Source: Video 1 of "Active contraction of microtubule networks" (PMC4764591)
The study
The authors add 2.5 µM Taxol to meiotic (CSF-arrested) Xenopus laevis egg extract, which makes microtubules assemble rapidly and stabilises them. This separates motor-driven organisation from microtubule growth and shrinkage. They load the extract into thin rectangular microfluidic channels, film the microtubules, and ask how motor proteins organise them. Actin filaments are absent because of Cytochalasin D. There are no cells in the view.

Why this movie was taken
It is part of the basic description, at high magnification, of regions of the channel with isolated microtubule asters. No motor inhibitor is mentioned for it. Magenta shows microtubules (the methods describe Alexa-647 labelled tubulin); green shows a labelled NUMA antibody, used as a proxy for microtubule minus ends. Single panel, both channels merged. The printed clock (minutes : seconds) runs from 00:00 to 05:00 over 151 frames, so about 2 s apart. The delay between Taxol addition and 00:00 is not stated for this movie. Scale bar 10 µm.

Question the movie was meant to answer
How do isolated asters behave over several minutes, and where is the NUMA signal relative to the microtubules?

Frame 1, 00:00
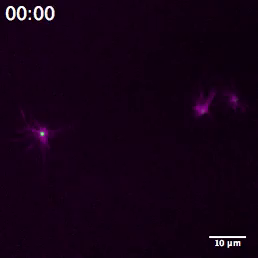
Meiotic frog egg extract is cytoplasm without cells, still holding the tubulin, motors and crosslinkers that build a spindle. Taxol has driven its tubulin into microtubules and suppressed their growth and shrinkage, so later rearrangement should mostly reflect motors moving and sorting existing filaments. With actin filaments absent, actomyosin contraction is not expected to contribute. In spindles, dynein walks toward minus ends and, with NUMA, carries and tethers minus ends together into poles; plus-end-directed motors such as Eg5 can slide antiparallel microtubules apart. The test here is whether the same activities hold an aster together, and perhaps draw neighbouring asters into one.

Microtubules are already organised into three separate asters. The left one is the clearest: bundles reach roughly 8–10 µm out from a core where NUMA forms a single spot about 1 µm across, which suggests that minus ends are gathered inside and plus ends point outward. The two on the right lie about 9 µm apart, close enough for their arms nearly to meet, and the nearer of them (the middle aster) is about 44 µm from the left one. Their NUMA signal is weaker and more diffuse, either because their minus ends are less tightly focused or because they lie out of the focal plane. One still frame cannot show whether motors are pulling between them.

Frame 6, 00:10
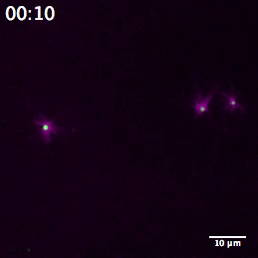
All three asters now show one compact NUMA spot with microtubule arms spreading from it, as expected if dynein and NUMA hold the minus ends together. The spot is close to the middle of the left aster's arms, but in the middle aster it lies about 1 µm to one side of the brightest microtubules, so minus ends can be focused without symmetric arms. Polarity itself is inferred from NUMA, not seen. The two right-hand asters resolve from hazy NUMA signal to distinct spots within seconds, so the earlier option of poorly focused minus ends now looks less likely than asters lying out of focus. Because the left spot brightens over the same interval, a focus shift explains this better than new NUMA recruitment. It also probably explains why the left aster's longest arms fade, since Taxol should prevent rapid disassembly.

The left aster shifts steadily by about 2 µm, arms and core together, mostly sideways to the line toward the others. With no visible microtubules bridging that gap, extract flow is a likelier cause than motor pulling. The right-hand pair stays separate; its cores end about 8.5 µm apart, less than 1 µm closer, and their hazy start makes even that uncertain, so attraction is not established.

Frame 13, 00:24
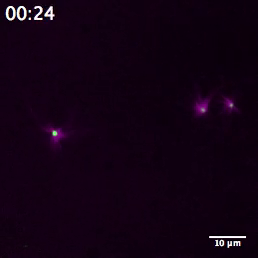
The right-hand pair now draws together: its NUMA-marked cores go from about 8.5 to 7.7 µm apart, nearly all of it after 00:16, and the outer aster does most of the moving. Their microtubule arms reach toward each other, so plus ends may overlap. Dynein bridging such arms and walking toward minus ends would pull the cores together, but uneven flow or tilting could do the same over so short a distance.

The left aster argues against steady pulling across the long gap. It drifts toward the pair throughout, but first rises about 1 µm, then reverses after 00:14 and sinks about 3 µm, at roughly 0.3 µm/s. Its arms largely keep their arrangement, as expected of a crosslinked body carried by flow.

NUMA still sits at one edge of the middle aster, and is now becoming off-centre in the left one too. Motion between channel exposures could add some of the left aster's offset.

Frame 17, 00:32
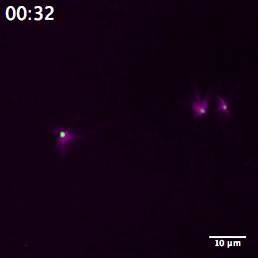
The right-hand pair keeps converging: its NUMA-marked cores close from about 7.8 to 6 µm, at roughly 0.2 µm/s, with most of the approach after 00:26. This continued displacement makes simple tilting less likely and fits dynein on overlapping arms drawing minus-end cores together, at a speed within dynein's known range. The outer aster does nearly all the travelling while the middle core stays almost still, so if they pull on each other, the middle one probably experiences more drag, adhesion or an opposing flow. No continuous microtubule bridge is visible across the gap.

The left aster meanwhile advances about 2 µm toward the pair, opposite to the outer aster, and its sinking slows. One uniform flow cannot move them in opposite directions, but converging or uneven flow still could.

NUMA remains compact in all three, so the minus-end focus survives transport. The left aster's downward arm becomes clearer while its upper arms fade, probably through tilting or focus rather than microtubule turnover.

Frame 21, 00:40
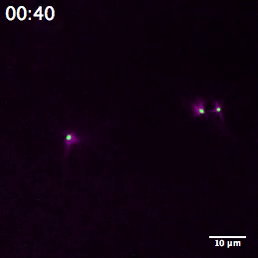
The right-hand pair keeps converging at an unchanged pace of about 0.2 µm/s: its NUMA-marked cores close from about 6.2 to 4.6 µm. The outer aster again makes almost the whole journey. A thin microtubule arm from it now reaches most of the way to the middle core, giving the first clear candidate for a physical link. Dynein crosslinking such an arm to the middle aster's microtubules could draw the minus ends together. A pull that strengthened with overlap would have sped the approach up, which is not seen, and converging flow is still not excluded.

NUMA brightens abruptly in both right-hand cores at 00:40, while upper arms of the middle aster and side arms of the left aster fade. Changes this sudden in all three point to a focal shift, not NUMA recruitment or microtubule loss, and may also explain why the arm became visible only now.

The left aster moves another 2 µm, mostly toward the pair, as an intact body with no visible bridge, so flow remains its likeliest driver.

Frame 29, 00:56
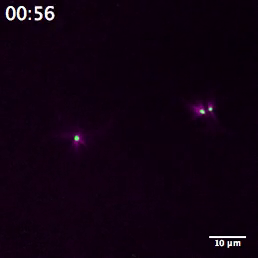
The right-hand asters keep closing without yet fusing. Their NUMA-marked cores go from about 4.6 to 2.3 µm apart, at a fairly steady 0.15 µm/s, slightly slower than before, and remain two distinct spots. The outer aster still does nearly all the travelling, and its thin inward arm is lost from view as the gap closes, while a longer arm trails behind it. Dynein working on overlapping microtubules could produce this sustained approach, bringing minus ends together, though flow is not excluded.

The middle core's NUMA spot stays slightly elongated, about 1.15 by 0.87 µm, as it already was at 00:32 when the partner was far away, and not along the line to its partner. Unresolved sub-clusters or tilt are therefore likelier than stretching by the pull.

The left aster advances another 2 µm toward the pair more slowly than before, and its sinking stops near 00:46. Its downward arm fades while side arms appear and NUMA looks more central. With Taxol-stabilised microtubules, this probably reflects rotation or focus, making some of the earlier off-centre appearance a matter of viewing angle.

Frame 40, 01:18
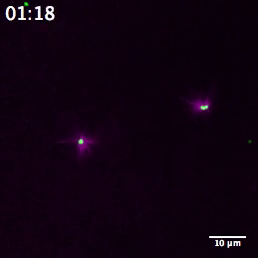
The right-hand asters are now joining at their minus ends. Their NUMA-marked cores close from about 2.3 to 1 µm and touch as a two-lobed body rather than one round spot, while their arms share a common halo. The approach slows from roughly 0.1 to 0.05 µm/s. Dynein could still be drawing minus ends together, with resistance probably growing as dense, crosslinked cores and splayed arms have to rearrange. After 01:08 the pair rises about 1 µm together, consistent with mechanical coupling, though shared flow could do the same. The NUMA cluster lies at one edge of the joint array, so sorting is not yet symmetric.

The left aster moves about 1.2 µm toward the pair but sinks again by nearly 1 µm. Since the pair rises, their separation barely shrinks, which favours uneven flow over long-range attraction. Its arms look clearer, probably through focus.

Two NUMA-channel specks appear without visible microtubules; they may be antibody aggregates, so this signal alone does not prove minus ends.

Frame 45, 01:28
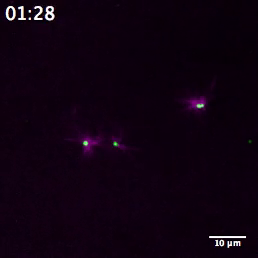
A fourth aster enters the focal plane about 8 µm from the left one, on the side facing the pair. Its microtubules show faintly from about 01:22, its NUMA appears as a blur at 01:26, and it sharpens into a compact spot by 01:28. That order suggests a formed aster rising or sinking into view rather than rapid nucleation. Its clearest arm extends about 6 µm away from the left aster, with NUMA at the arm's near end, as expected for focused minus ends.

The left aster stops sinking near 01:24, then moves about 0.6 µm toward the newcomer in the last 2 s. The newcomer shifts a similar distance the same way, so their gap holds, which suggests shared flow or mechanical coupling rather than attraction so far.

The merging pair travels about 1.2 µm together, mostly toward the left aster, but its NUMA lobes remain about 1 µm apart. Fusion has therefore slowed markedly or paused, perhaps because the crosslinked cores resist mixing. Because the pair and the left-hand asters move in opposite directions, stage drift alone cannot account for these motions.

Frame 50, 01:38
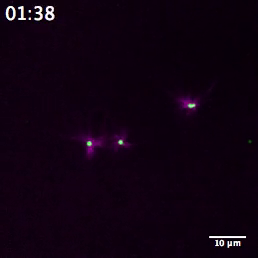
The asters are being drawn toward the middle of the group, but without visible contact across the long gap. The merged pair travels about 2.3 µm toward the newcomer, while the newcomer advances about 1.4 µm toward it, narrowing their gap from roughly 25 to 22 µm. Converging flow in the extract could do this. Motor pulling through microtubules too faint or out of focus to see remains possible.

The newcomer outruns the left aster, which follows by about 1 µm, so their gap widens slightly to 8.5 µm. This argues against the rigid coupling I considered earlier. The right-hand pair began converging from a similar distance, so proximity alone is evidently not enough; probably too few arms overlap for dynein to engage.

The newcomer now shows several arms around a brighter, more central NUMA spot, as expected of a minus-end-focused aster coming further into focus. The pair's NUMA lobes stay about 1 µm apart, so mixing of its joined cores remains stalled even as they move together.

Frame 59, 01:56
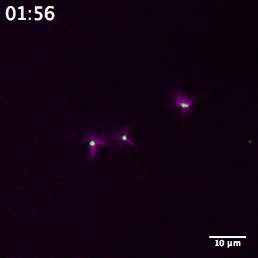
The asters keep gathering without visible contact: the gap between the merged pair and the newcomer shrinks from about 22 to 19 µm, roughly half its previous rate. The pair does most of the closing, moving steadily toward the newcomer while sinking about 0.8 µm until 01:44, then rising back. The newcomer's rise is concentrated after 01:52, as the pair also rises, while the left aster stays level. Uneven flow explains this wandering more easily than a taut link, though weak pulling through unseen microtubules could be superimposed. The asters follow different paths, so the stage alone cannot be drifting.

The left aster barely moves until 01:50, then advances about 0.8 µm. It remains nearly 9 µm from the newcomer although their arms almost meet, so dynein probably needs more, or suitably arranged, overlap to engage.

The pair's NUMA lobes are still distinct, about 1 µm apart, beneath a halo lying mostly to one side. Its minus ends are thus joined but not remodelled into one focus.

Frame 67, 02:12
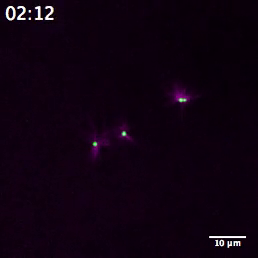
The long-range gathering has almost stopped. The merged pair and the newcomer rise nearly in parallel, by about 1.5 and 1.2 µm, so their gap shrinks only from about 18.7 to 18.3 µm. Shared extract flow explains this better than a sustained motor pull.

The left aster advances about 0.8 µm toward the newcomer without rising with it. Their gap narrows from about 8.8 to 8.3 µm, mostly before 02:04, too little to show that dynein has engaged. Its arms and NUMA dim together at 02:12, more likely a focal change than disassembly of Taxol-stabilised microtubules.

The pair's NUMA lobes become easier to separate and stay about 1 µm apart, perhaps as the cluster tilts into view. Its minus-end foci remain joined but unmixed.

Small NUMA-channel specks appear several micrometres apart from one frame to the next, while the asters creep. If they are single particles they move freely through the extract, probably as antibody aggregates, whereas the larger asters are slower to respond.

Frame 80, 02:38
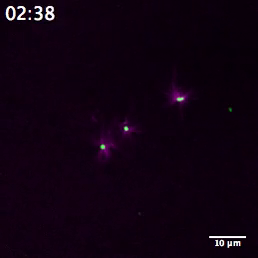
The left aster and the newcomer are circling each other rather than fusing. Their NUMA-marked cores stay about 8–8.5 µm apart while the line between them turns by nearly 20°, mostly between 02:20 and 02:34, as the left aster moves about 2 µm toward the pair and sinks while the newcomer rises. The newcomer's main arm turns in the same direction, and the left aster's lower arm appears to do so slightly. Swirling extract flow could produce this, as could a loose link between their arms; dynein reeling in overlapping microtubules should have shortened the gap.

Gathering resumes, so the near-stop at 02:12 was only a pause. The newcomer-to-pair gap falls from about 18.3 to 16.6 µm, fastest after 02:24, still without a visible bridge.

The merged pair's NUMA lobes blend into a slightly shorter bar, their spacing falling from about 1 to 0.8 µm. The cores may be pressing closer, or the line between them may be tilting out of the image plane; a single round minus-end focus has not formed.

From 02:24 a faint microtubule bundle without detectable NUMA appears above the left aster and drifts toward it, perhaps part of an out-of-focus array.

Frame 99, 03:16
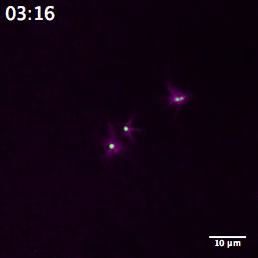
The left aster and the newcomer are now converging, so the circling at 02:38 was not a stable arrangement. Their NUMA-marked cores close from about 8 to 6 µm in bursts: a first step by 02:44, a near-stall until about 03:02, then almost 1 µm in 8 s before slowing again. Dynein intermittently gaining and losing grip on overlapping arms could give this stop-and-go approach, at a burst speed (about 0.13 µm/s) like that of the first pair. The left aster does virtually all the moving while the newcomer stays put. The line between them turns a further 12° or so, nearly all by 02:50, so local flow may have helped the first step, whereas the second burst runs almost along the line.

The newcomer's arms now splay away from the left aster, with NUMA at their near ends. Its minus-end focus therefore faces its partner, perhaps leaving the left aster's own arms to provide much of any overlap. The faint bundle above them turns and fades near 03:12, as an upper arm of the left aster comes into view; capture is not shown.

The newcomer-to-pair gap holds near 16.5 µm, so wider gathering has paused. The pair's NUMA resolves into two lobes again, dimmer, and their spacing grows from about 0.85 to 1.1 µm after 03:04. Tilt or focus is the likelier reason, but the foci clearly remain unmixed after two minutes in contact.

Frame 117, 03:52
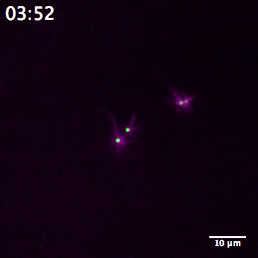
The left aster and the newcomer are now closing faster. Their NUMA-marked cores go from about 6 to 3.9 µm apart, barely closing until 03:34 and then speeding up to roughly 0.14 µm/s by 03:52. The early lull is not a halt: the newcomer shifts about 0.7 µm away, between 03:22 and 03:34, while the left aster keeps following. The left aster then travels almost straight along the line joining them, and the line's earlier turning has largely stopped. That favours a force between the two over swirling flow, probably dynein gaining grip as overlap grows, though no bridge is visible.

The puzzle is that the newcomer, which shows fewer arms and should have less drag, moves back by only about 0.25 µm toward its partner. Its shift shows it is not firmly stuck, so unseen microtubules linking it elsewhere, or flow pushing the left aster, are likelier reasons than rigid adhesion.

The left aster's upper bundle sharpens and bends outward at its tip, perhaps trailing under drag. NUMA stays compact in both cores.

The merged pair drifts about 1.3 µm away after 03:40, leaving its gap to the newcomer near 17 µm, so wider gathering has not resumed. Its NUMA lobes separate further, from about 1.1 to 1.45 µm by 03:28, one dimmer than the other; tilt or focus could cause this, but a slight loosening of the joined cores is not excluded.

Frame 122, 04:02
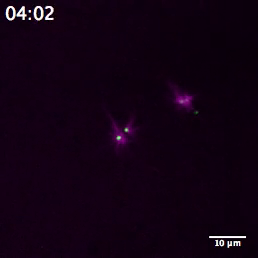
The left aster and the newcomer are still closing, but the approach brakes before their minus ends touch. Their NUMA-marked cores go from about 3.9 to 3.2 µm apart by 03:58, at roughly 0.12 µm/s, then converge only slightly to 04:02. The left aster again covers most of the distance. After 03:56 the newcomer gives way by about 0.3 µm toward its partner, consistent with mutual pull. From 03:58 both drift the same small way, so coupling or shared flow could also explain it. Dynein may be working against growing resistance from crowded arms, or may have lost grip briefly, as in the earlier stop-and-go phase.

The merged pair's NUMA lobes dim but stay about 1.4 µm apart, while its microtubule halo persists, so a focal change is likelier than NUMA loss. Its gap to the newcomer widens slightly, to about 17.5 µm.

A NUMA-channel speck seen intermittently beside the pair ends at the edge of its halo. If it is one particle, it could be riding flow or dynein, but no microtubule track is clear.

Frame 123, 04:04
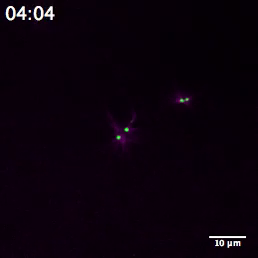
The left aster and the newcomer remain stalled just short of contact: their NUMA-marked cores stay about 3 µm apart and neither moves measurably in 2 s. This extends the braking seen since 03:58. Crowded arms may be balancing dynein's pull, but so short a pause could also be another lapse in grip.

NUMA in the merged pair sharpens abruptly into two bright lobes, still about 1.4 µm apart, which supports a focal change rather than NUMA loss as the cause of the earlier dimming. Its minus-end foci are therefore intact but still unmixed. Microtubule signal fades in every aster and in the background too, so this is an imaging change, not disassembly of Taxol-stabilised filaments.

The newcomer's upper arm now looks curved, with a faint NUMA-channel speck on it about 2.5 µm from the core. It could be a small minus-end cluster that dynein might carry inward, or an aggregate; one frame cannot tell. The speck beside the pair is no longer visible.

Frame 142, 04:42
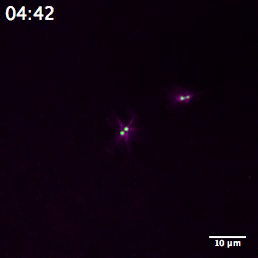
The left aster and the newcomer have resumed merging, so the stall at 04:04 was only a pause. Their NUMA-marked cores hold near 3 µm until about 04:12, then close steadily to 1.5 µm at roughly 0.05 µm/s, about a third of the speed before the stall. The first pair also slowed before contact. Dynein is probably still drawing minus ends together against resistance from crowded, crosslinked arms. The left aster does most of the travelling, nearly along the line between them. The newcomer yields about 0.25 µm until 04:36, roughly a quarter of the closing, as a mutual pull would predict, then both shift toward the older pair and it gives most of that back. The two cores remain distinct while their arms splay from a shared microtubule array.

The NUMA speck on the newcomer's arm creeps perhaps 0.4 µm coreward before becoming indistinct. That hints at minus-end transport, but is barely resolvable.

The older pair keeps two lobes about 1.5 µm apart, joined by a faint NUMA bridge. Its gap to the newcomer widens from about 17.6 to 18.4 µm by 04:30 and then eases to 18, so attraction between the two groups is not evident.

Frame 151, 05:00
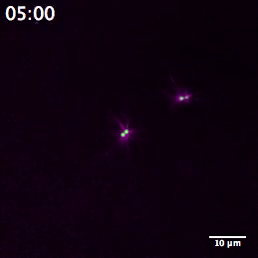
The left aster and the newcomer now join at their minus ends, but their cores do not mix. Their NUMA spots close from about 1.5 to 1.25 µm by roughly 04:54, touch, then hold that spacing to the end. Both sink, mostly between 04:48 and 04:54, and the newcomer travels farther (about 0.7 against 0.4 µm), so here it is the newcomer that closes the gap. Shared flow plus dynein pull could explain this motion. The arms still splay outward, and one upper arm fades, probably through tilt or focus.

The older pair barely moves and keeps two lobes about 1.4 µm apart, more than three minutes after joining. Dense crosslinking, perhaps by NUMA, probably resists mixing of the focused minus ends.

Over five minutes, four visible asters become two double-cored arrays nearly 19 µm apart, centre to centre. NUMA stays near microtubule convergence points, fitting dynein-driven clustering at close range, though without inhibition the motor remains inferred and flow a contributor.

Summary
Taxol-stabilised microtubules in meiotic egg extract are already gathered into asters at 00:00. Each has a compact NUMA spot where its arms converge, implying that minus ends are held together. In reconstitutions, NUMA activates dynein, binds minus ends and lets dynein carry them as cargo to other minus ends (PMC11812572). That would also draw together asters whose arms overlap.

The right-hand pair closes from about 9 µm at 00:00 to touching cores near 01:18, at roughly 0.15–0.2 µm/s before slowing. The left aster drifts inward, probably carried largely by extract flow. A fourth, already formed aster comes into focus by 01:28. The left aster and this newcomer stay 8–9 µm apart, circling until 02:38, then converge in bursts, stall near 3 µm around 04:00 and touch by about 04:54. Both mergers stop at paired cores. The movie ends with two double-cored arrays about 18.7 µm apart, centre to centre. Dynein's role is inferred here, because no motor was inhibited; a published commentary on the study says motor inhibition assigned 96% of the active stress in the contracting networks to dynein (PMC4764552).

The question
The movie answers both halves partly. Isolated asters keep their focused cores for minutes, drift, and join when near: separate at 00:00, first pair closing at 00:40 and joined by 01:18, second pair closing at 03:52 and joined by 05:00. It does not separate motor pulling from flow, and two mergers are a small sample. Flow is a serious rival: in the study's Video 2, from other channel regions, neighbouring aster clusters travel together at about 0.25–0.3 µm/s for over a minute, as fast as the asters here. Flow alone explains less easily why two cores approach along the line joining them and then stop at contact.

NUMA clearly sits where arms converge, as compact spots rather than along the arms (00:40, 01:56, 03:52, 05:00). It is often off-centre in the visible array (about 1 µm in the middle aster up to 00:40; at the near end of the newcomer's arms at 03:52). Tilt or focus could cause that, so exact centring remains unresolved.

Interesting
1. Joined cores do not mix. The first pair keeps two NUMA foci for over three minutes, and both approaches slow before contact, the first below about 2 µm and the second from about 3 µm. In human cells NUMA can form droplets that fuse like liquids (PMC8660824); these cores do not round up, so crosslinked microtubules may hold them apart. Confidence: high for persistence, low for cause. Test: longer 3D imaging, photobleaching one NUMA lobe, or partial NUMA depletion.

2. One partner does most of the moving in each merger. From 02:38 to the end the left aster covers about 6.3 µm of the closing and the sparser newcomer less than 0.5 µm, almost all of it in the last seconds, though the newcomer can shift. Hidden microtubules, weak adhesion or flow could explain this. Confidence: moderate for the asymmetry, low for cause. Test: tracer beads to map and subtract flow, with and without dynein inhibition.

3. The spacing of the first pair's joined cores changes after contact: about 0.95 µm at 01:18, 0.85 µm at 03:00 and 1.45 µm by 03:28. The cluster may tilt, so that its true spacing is at least 1.4 µm throughout, or the cores may loosen again. Confidence: moderate for the change in projected spacing, low for cause. Test: fast 3D imaging of NUMA and tubulin.

